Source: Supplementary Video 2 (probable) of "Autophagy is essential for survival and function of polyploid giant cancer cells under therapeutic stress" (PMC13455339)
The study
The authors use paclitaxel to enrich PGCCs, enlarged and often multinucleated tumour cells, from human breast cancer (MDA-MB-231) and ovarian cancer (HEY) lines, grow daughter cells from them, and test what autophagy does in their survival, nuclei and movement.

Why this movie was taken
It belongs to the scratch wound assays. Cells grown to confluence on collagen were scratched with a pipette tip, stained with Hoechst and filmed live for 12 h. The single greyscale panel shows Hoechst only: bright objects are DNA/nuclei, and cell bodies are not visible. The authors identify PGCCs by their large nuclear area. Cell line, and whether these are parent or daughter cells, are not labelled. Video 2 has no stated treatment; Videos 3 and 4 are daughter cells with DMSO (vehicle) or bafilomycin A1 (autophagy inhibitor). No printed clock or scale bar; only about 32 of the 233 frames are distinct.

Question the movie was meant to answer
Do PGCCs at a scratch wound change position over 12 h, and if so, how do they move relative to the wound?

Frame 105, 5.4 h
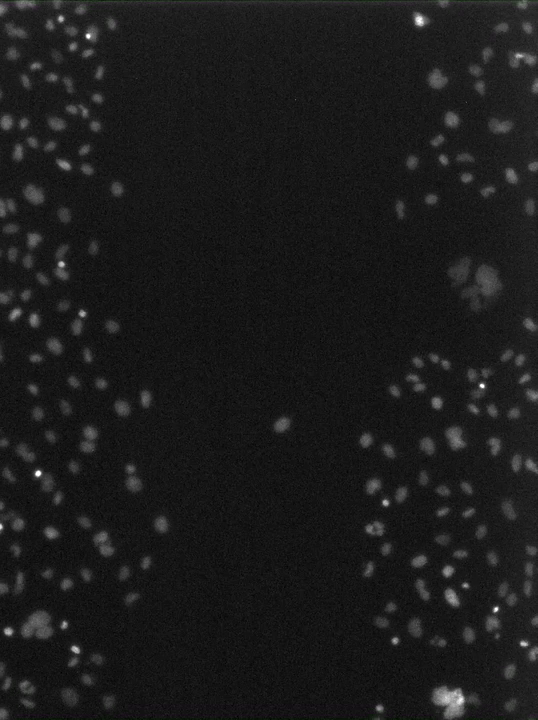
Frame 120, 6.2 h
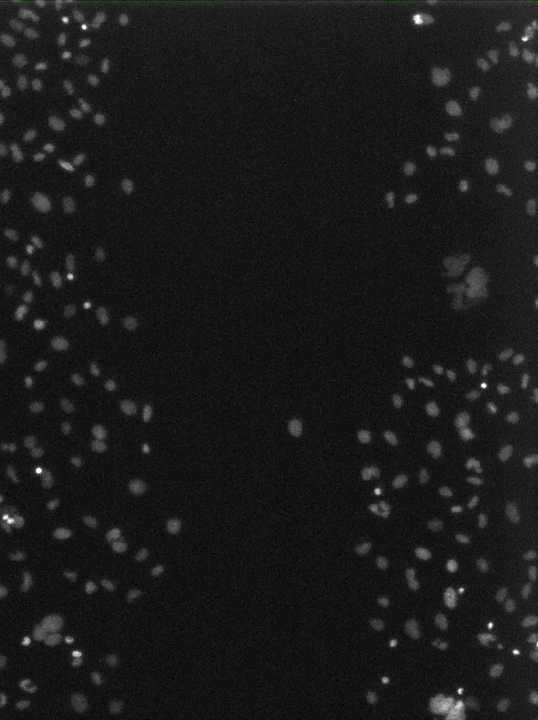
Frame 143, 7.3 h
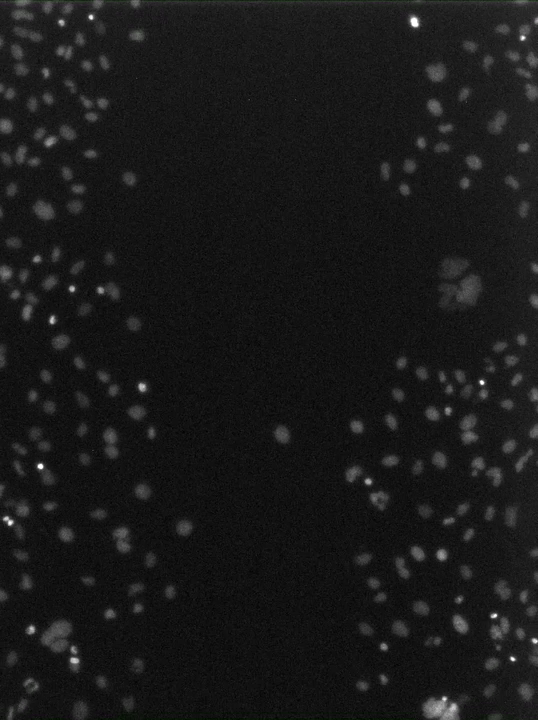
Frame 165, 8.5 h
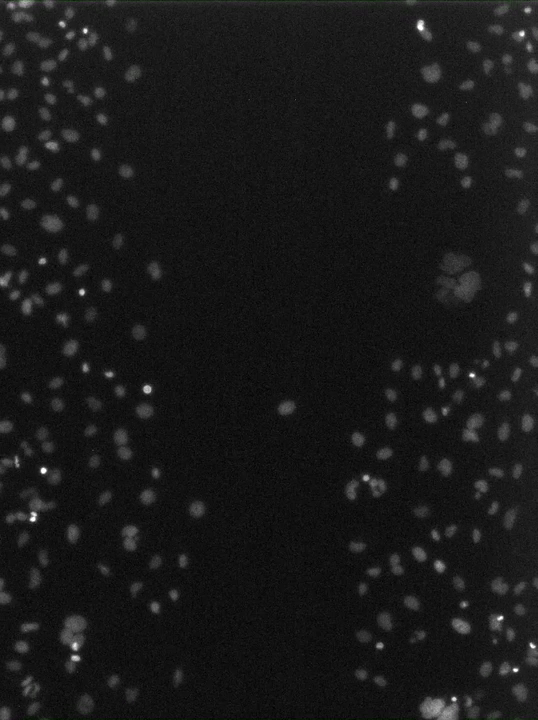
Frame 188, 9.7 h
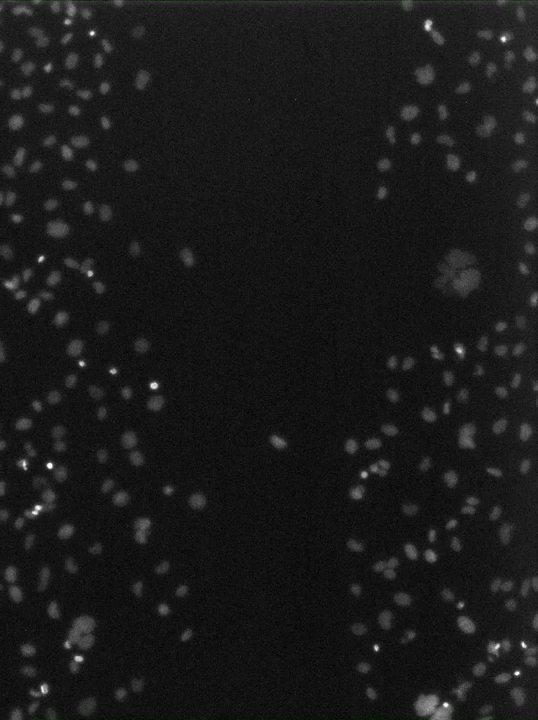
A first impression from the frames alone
Two abnormal nuclei and a condensed body turn together through about half a revolution, as one near-rigid trio. Seen: the two nuclei start well apart (3.1-4.6 h) and are close together by about 5.8 h, with the condensed body between them. The line joining them then turns smoothly and without reversal: C-shaped nucleus above and fragmented one below at 5.8 h, side by side near 8.5 h, order swapped by 11-12 h. I estimate 180-190 degrees anticlockwise, about 30 degrees per hour, with nearly constant spacing. From about 7.3 h the condensed body keeps the same side of the turning axis, so it co-rotates and does not act as a fixed pivot. The trio's centre barely gains ground into the gap although it sits at the wound front. My notes followed these objects separately and missed the shared turn. Known: pairs of adherent cells can rotate around each other, and cell fusion is one proposed route to polyploid cells. Inference: either two coupled cells orbit with shared debris, or the nuclei now share one cytoplasm after fusion or were always linked, and circulating actomyosin turns them. The turn is opposite to that of the multilobed PGCC candidate, so neither field rotation nor one common handedness explains both. Coupled rotation could be a way for leaders to stay motile without invading.

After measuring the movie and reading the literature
Two odd nuclei circle each other, not rigidly
In one of the 28 close pairs we could track at this wound, two misshapen cancer-cell nuclei swung about 200 degrees around each other in 6.6 hours with an older bright body between them, sliding past one another and not turning as a rigid unit; whether they are two cells or one cannot be told from a DNA stain.

What cannot be settled comes first: the movie shows only DNA, so two touching cells and one cell with two nuclei cannot be separated, and no mechanism was tested. Everything here rests on one pair, chosen by eye.

That pair does turn. At the lower right wound front a C-shaped nucleus and a fragmented one approach from 53 px apart with a nearly fixed bearing until about 5 h. The line joining them then turns anticlockwise by 203 degrees by 12 h, in 17 of 17 distinct steps, about 31 degrees per hour. A second segmentation, seeded on the same tracks but without masking the debris, gives 201 degrees. The shapes stay recognisable, the stage barely shifts and neighbours do not turn. The midpoint gains nothing into the gap but slides 33 px along the edge.

The 'near-rigid trio' is not there. Spacing falls from 43 to 25 px and partly recovers, the rate varies from 16 to 60 degrees per hour, the angle at the bright body bends from 165 to 104 degrees and back, and each nucleus turns far less on its own axis (about 40 degrees by registration) than the pair does.

The bright body is older than the encounter. It lies nearly still in the gap at frame 1, is against the C-shaped nucleus by about 2.7 h, and is then carried. It is neither a pivot nor a product of the turn. Uptake, as opposed to sticking, is inferred.

I favour two crawling cells swapping places, at about 60%. MDA-MB-231 doublets do this almost invariably, and not rigidly, in PMC8491951, though usually faster. Unrelated tracks pasted side by side that stay close turn 200 degrees or more in only 4 of 4,046 cases. One test I had counted in favour did not hold: the faster-when-closer correlation (-0.63) is reached by 8% of pasted pairs and is partly geometry, so I no longer use it. A shared cytoplasm keeps about 20% and chance passing about 15%. The nuclei's velocities are only weakly opposed (-0.16).

Among close pairs that could be tracked, a large mutual turn of two nuclei appears in 1 of 28 here and 1 of 51 in the probable bafilomycin movie, the latter resembling a pass-by. Coverage is partial, so this is no frequency.

The source paper reports only directional or stationary PGCCs and end-point counts. What remains new is one unreported pair with unusual nuclei showing a known behaviour. A membrane label with two-colour mixing would decide between doublet and fusion.

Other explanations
1. One shared cytoplasm (fusion after about 3-5 h, or an already binucleate large cell): about 20%. For: both nuclei abnormal; spacing bounded at 25-43 px; C's notch faces inward for part of the turn; daughter-cell cultures do contain large multinucleate cells (Supp. Fig. 7). Against: separate approach from 53 px, though a large cell could span that distance. Non-rigidity does not separate this from a doublet.
2. Chance passing of independent crawlers: about 15%. The pasted-track null makes it rare (also net at least 180 deg in 62 of 24,083 close-staying pairs), but it ignores exclusion by neighbours and shared flow, pairs start at a fixed 38 px, and this pair was picked by eye. A pass-by of 211 deg does occur in other4.
3. Other, about 5%: for example passive turning by unseen neighbours.
4. Rigid trio: rejected.
5. Field rotation, drift or repeated frames: rejected. Defocus affects only frames before 60.
6. D as a fixed pivot or new fragment: rejected; it predates contact by over 2 h and its bearing turns.

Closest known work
Nearest, opened (passages): PMC8491951. MDA-MB-231 doublets on a 2D substrate almost invariably rotate (57 tracked), 'not a simple rigid body rotation' but position swapping, with intermittent reversals; doublets form by division or random encounter. Same: one of the two lines used here, 2D, non-rigid swapping. Differs: normal low-density cells, no scratch, no misshapen nuclei or body between, usually faster. Left as new: only that one pair with abnormal nuclei at a wound edge does it with an older condensed body between.
Not opened, abstracts only: PMC10259515 (zebrafish sibling hair cells invert by up to 180 deg); PMC7985374 (MDA-MB-231 doublets in confinement); PMC9957731 (live imaging of PGCC nuclear fusion and fragmentation, no paired rotation in the abstract); PMC5712531 (non-professional phagocytes engulf corpses). Searches for nuclei turning in fused or binucleate mammalian cells returned nothing close.

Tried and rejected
- Rigid-body test (axis-aligned montage, polar registration): failed.
- Speed-spacing anticorrelation as a doublet signature: dropped; the pasted-track null reaches it in 5-8%.
- Tracker bias from the debris mask: excluded, 201 deg without it.
- Drift and repeated-frame checks: negative.
- Pair survey: automatic links cover only 76 (main) and 92 (other4) of roughly 180 nuclei each, so a frequency for the field cannot be given; it does recover the target pair (219 deg, coarse centroids) as a positive control.
- Video 2 viewed for doublets: cells look separate and mostly elongated, nothing measured.
- Could not be run: membrane label, mixed-colour fusion test, cadherin or myosin block, handedness against the multilobed PGCC (not measured), and whether rotation keeps leaders from invading.

